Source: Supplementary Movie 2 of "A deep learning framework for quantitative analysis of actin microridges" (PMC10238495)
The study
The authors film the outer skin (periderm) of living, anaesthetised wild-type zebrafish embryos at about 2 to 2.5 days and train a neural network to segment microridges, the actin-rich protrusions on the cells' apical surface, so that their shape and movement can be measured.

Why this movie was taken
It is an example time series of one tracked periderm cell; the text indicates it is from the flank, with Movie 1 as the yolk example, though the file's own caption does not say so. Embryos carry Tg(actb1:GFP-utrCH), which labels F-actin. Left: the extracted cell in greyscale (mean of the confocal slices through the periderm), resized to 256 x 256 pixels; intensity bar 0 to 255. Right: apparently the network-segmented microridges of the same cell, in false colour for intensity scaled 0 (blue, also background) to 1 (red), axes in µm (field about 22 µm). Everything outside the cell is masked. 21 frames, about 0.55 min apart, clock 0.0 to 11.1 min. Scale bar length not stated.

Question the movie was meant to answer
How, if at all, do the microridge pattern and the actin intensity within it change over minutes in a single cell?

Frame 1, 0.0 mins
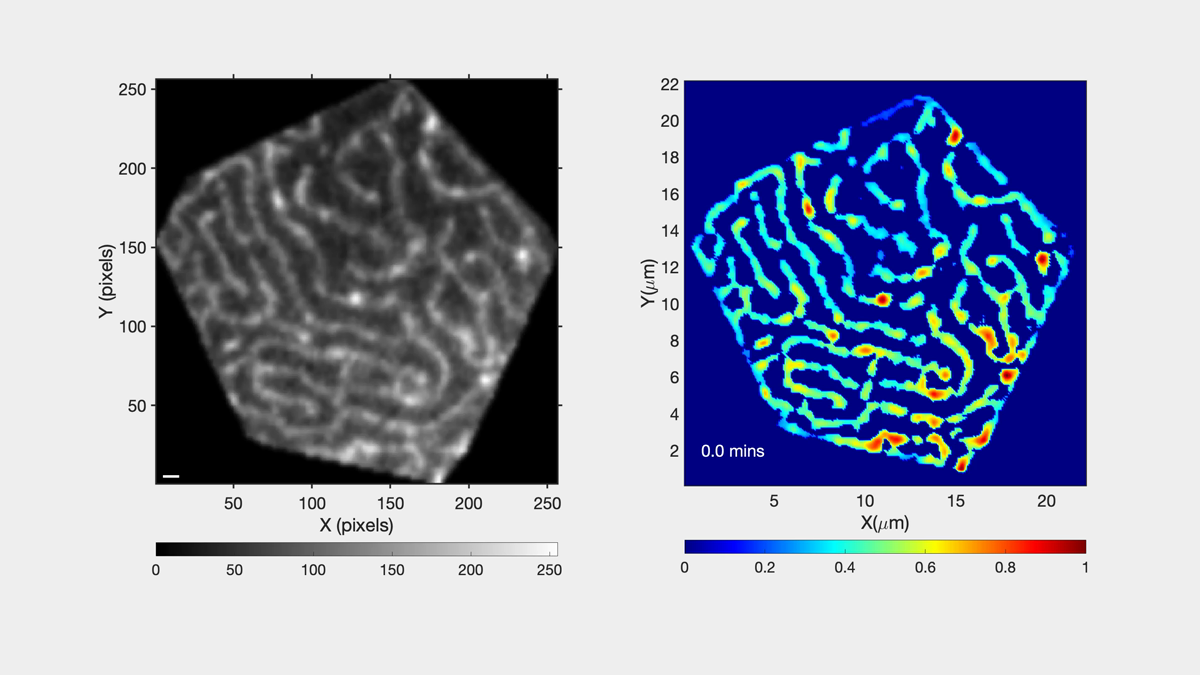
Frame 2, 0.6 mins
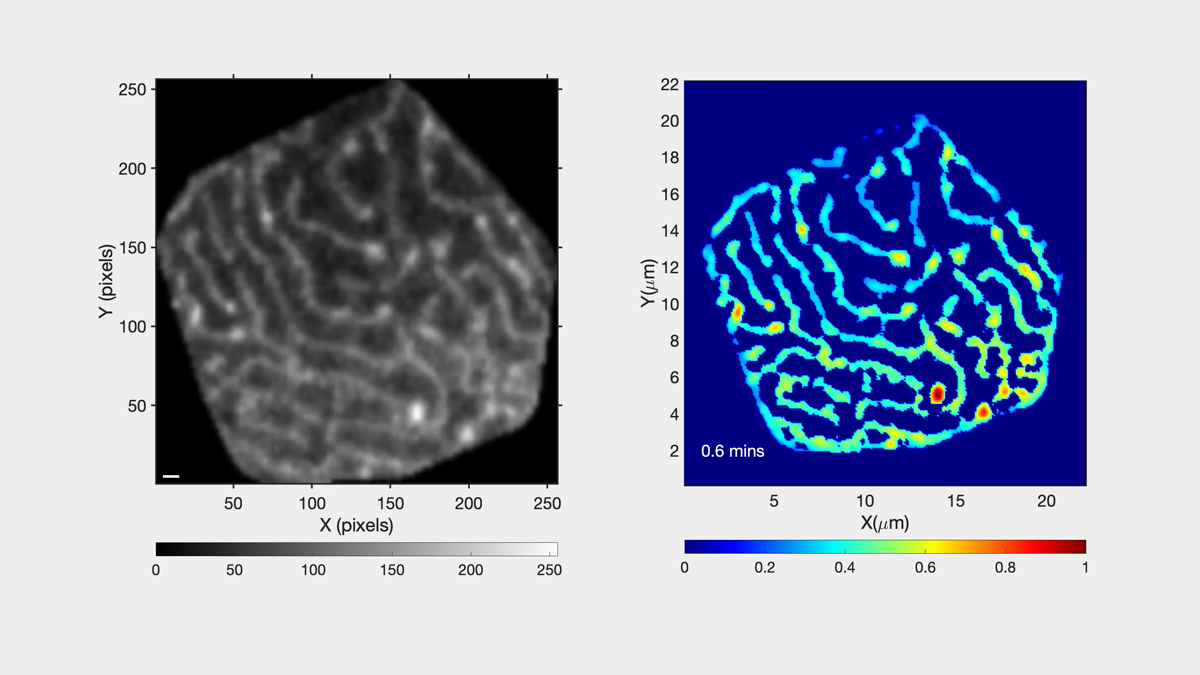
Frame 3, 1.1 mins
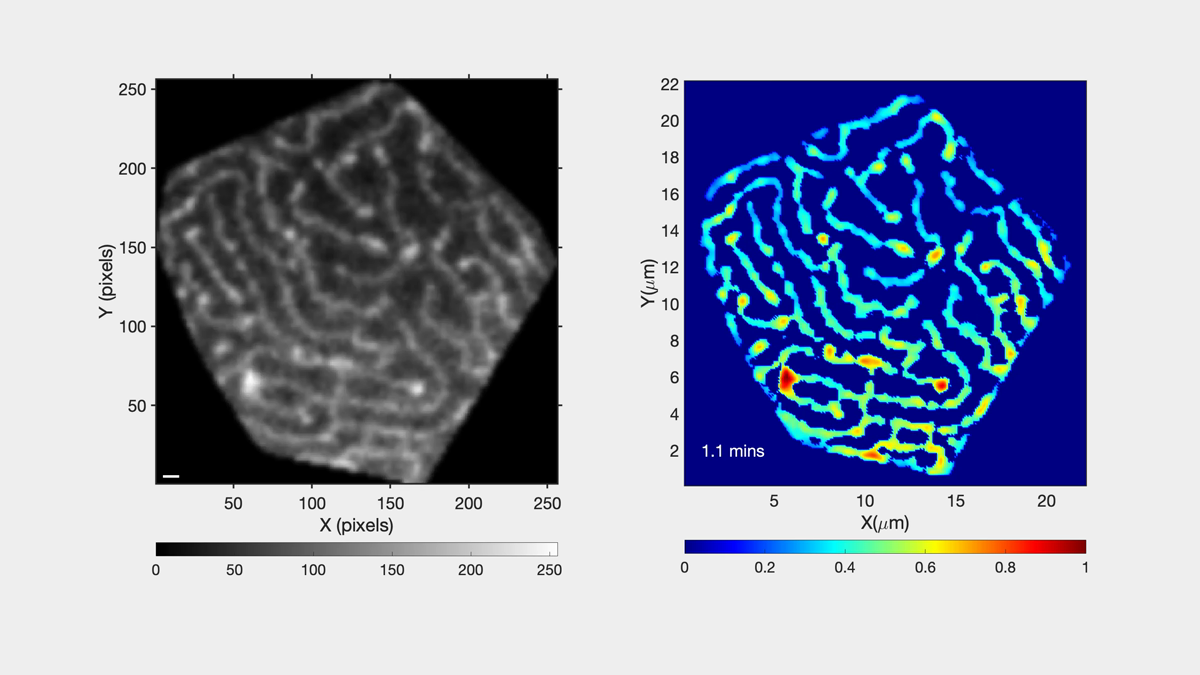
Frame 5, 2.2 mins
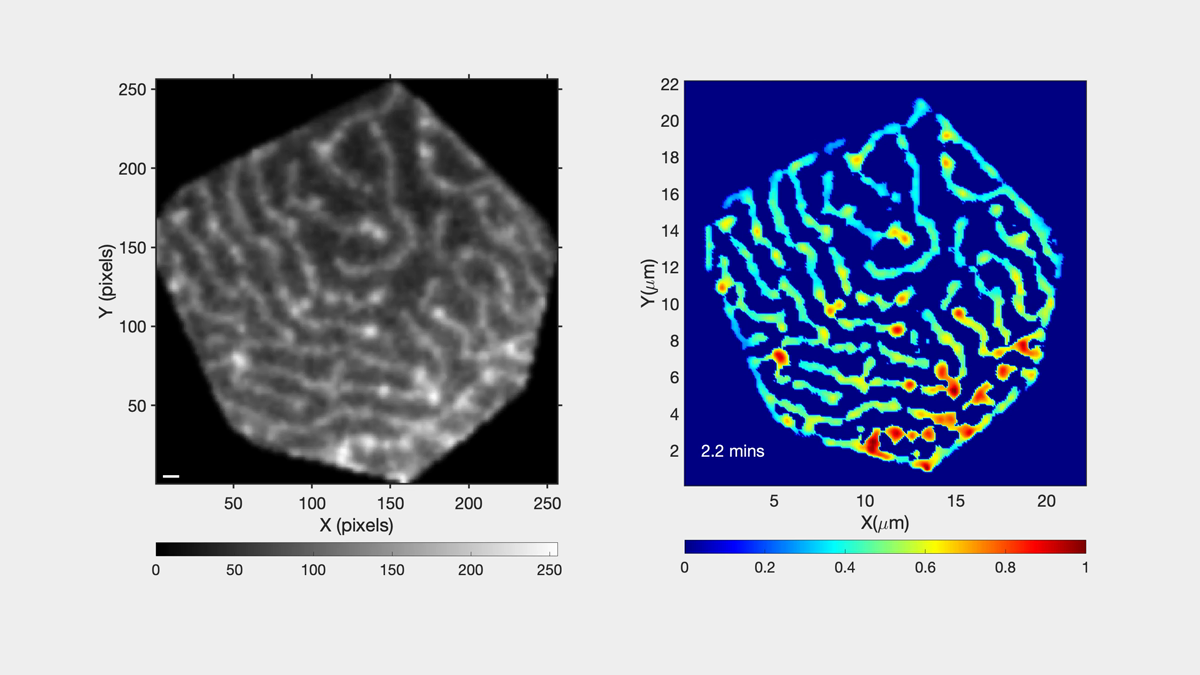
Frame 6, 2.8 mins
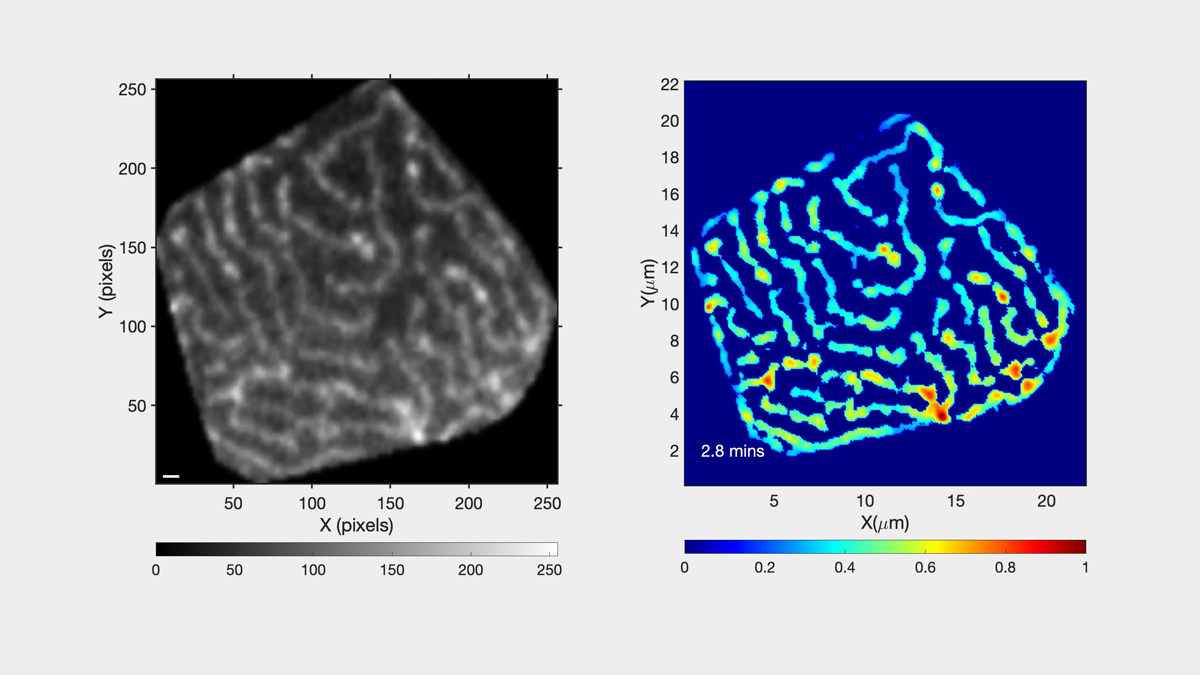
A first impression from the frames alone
The displayed frame order matches a text-sorted file list exactly. From the frames: the ridge pattern changes wholesale at displayed 5.0-5.6, 5.6-6.1 and 6.7-7.2 min. It runs on smoothly from 5.6 to 7.2, from 5.0 to 6.1 and from 11.1 to 0.0 min. Inference: this equals 21 files listed as 10-19, 1, 20, 21, 2-9. That is what text sorting gives when the number is followed by a character that sorts after digits. One simple rule explains all three breaks and also fixes the direction of time. If the same order fed any frame-to-frame measurement of microridge motion or intensity, false jumps would appear in those results. The 0.0 to 11.1 min clock would not be this cell's real history.

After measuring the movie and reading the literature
Two published skin-cell movies run out of order
The frames of this zebrafish skin-cell movie, and of a second cell's movie in the same paper (2 of 2 whole-cell movies checked), follow the order a computer gives when it sorts file numbers as text (10 to 19, then 1, then 20...), so their sudden pattern changes are not biological; for the second cell the published flow maps also appear to have been calculated in that order.

The question behind this movie is how a skin cell's actin ridges change over minutes. As displayed, the pattern changes gradually, breaks abruptly at 5.0-5.6, 5.6-6.1 and 6.7-7.2 min, then is gradual again. The reader proposed that the breaks are file order, not biology. Raw timestamps and scripts could not be checked, so the software cause is inferred.

The order itself is seen in 2 of 2 whole-cell movies. In this one, 17 of 20 joins have similarity 0.77-0.88 and exactly the three named joins do not (0.36-0.51). Placing displayed frame 11 first, then 14-21, 1-10, 12 and 13 brings 20 of 20 joins to at least 0.77, and similarity then falls steadily with separation (Spearman -0.90, against -0.42). A search told nothing about the rule finds this order with elastic scores; with affine scores one neighbouring pair swaps.

The second cell is the stronger test. In the 43-frame yolk movie the rule predicts seven breaks: 7 of 7 drop to 0.31-0.39 and 0 of the other 35 do. An unguided search returns files 43 to 1 without an error. The enlarged Movie 3a, same cell, breaks at the same places. Numbers sorted as text and followed by a letter or underscore give this order. Similarity cannot tell forward from backward; the direction rests on file numbers rising with time.

Does it reach the results? Tested in one cell only. The paper names these series as input to optic flow. In the strain movie the pattern under the arrows follows displayed order in 42 of 42 panels, and near breaks displayed neighbours explain the divergence map better than true ones in 9 of 9 comparable maps, though one is a near tie, the maps are not independent and the emulation is weak (held-out r = 0.23). An earlier emulation failed.

Against the reader's further prediction, mean divergence does not jump at breaks (0.042 against 0.046, p = 0.51). Averages may therefore hardly move; or the measure scarcely separates true motion from unrelated patterns. Movie 4a was uninformative, and Movie 5 has one odd frame one position later than the simple rule predicts.

Fig. 5b,c are truly consecutive, and static measures such as ridge spacing and length do not depend on order. Time courses and the claim of periodic fluctuation should be recalculated. The reordered movie fits earlier reports of ridges shifting continually. I found no mention or correction in print. The observation is real; its explanation is a data-handling artefact, not new biology.

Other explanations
(1) Real abrupt rearrangement of ridges. For: ridges do bend, merge and break (PMC4309568). Against: the blocks rejoin at 0.80-0.84 in the new order, and 7 of 7 breaks in another cell fall where the rule puts them. Less than 1%.
(2) Tracking swap to a neighbouring cell, or mis-cropping. Against: would not leave one smooth series that uses every frame of both movies. Less than 1%.
(3) Focus, slice-selection or mask differences. For: displayed frames 11 and 13 have smaller masks. Against: the same frames match their new neighbours at 0.81-0.84. Less than 1%.
(4) Only the movies were assembled wrongly and the analysis used the right order. For: no strain spike at breaks; weak emulator. Against: panel 1 of movie 3b in 42 of 42, and 9 of 9 maps. About 15% for the Movie 1 cell; open for the other cells.
(5) Another ordering rule, for example 1,10,11...: rejected.

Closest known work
Nearest paper opened: PMC10238495 (the source), which treats these series as real time and states no ordering problem in the parts read; a search for a correction returned none.
PMC4309568 (opened): similar zebrafish cells with GFP-UtrCH at 2.5 dpf; ridges constantly shift by bending, merging and breaking while overall pattern is maintained. Same: gradual rearrangement, as in the reordered movie. Differs: says nothing on frame order.
PMC6704121, PMC4895443, PMC7535935 (not opened; abstracts): microridge structure and length control.
A search for papers on file-sort errors returned nothing relevant; that text sorting puts 10 before 2 is established knowledge. Left as new: only that these two movies, and probably one cell's flow maps, are in that order.

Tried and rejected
Strain spike at the breaks: absent. First flow emulation: too weak (median 0.10; displayed next frame best in 8 of 42, 0 of 7 at breaks), replaced by a grid of smoothing, threshold and frame offsets selected away from breaks and tested on held-out frames. Movie 4a fixed-window similarity: low at many joins (also 5, 7, 12, 15, 17), not only the predicted 10, 11 and 13, so not informative. Movie 5 (10.6-14.5 min): one odd frame at 12.2 min, about 0.5 to both neighbours; numbering from 1 would put it at 11.7 min, so it does not match the simple prediction and stays unresolved. The first all-pairs background job was stopped by the sandbox and rerun.

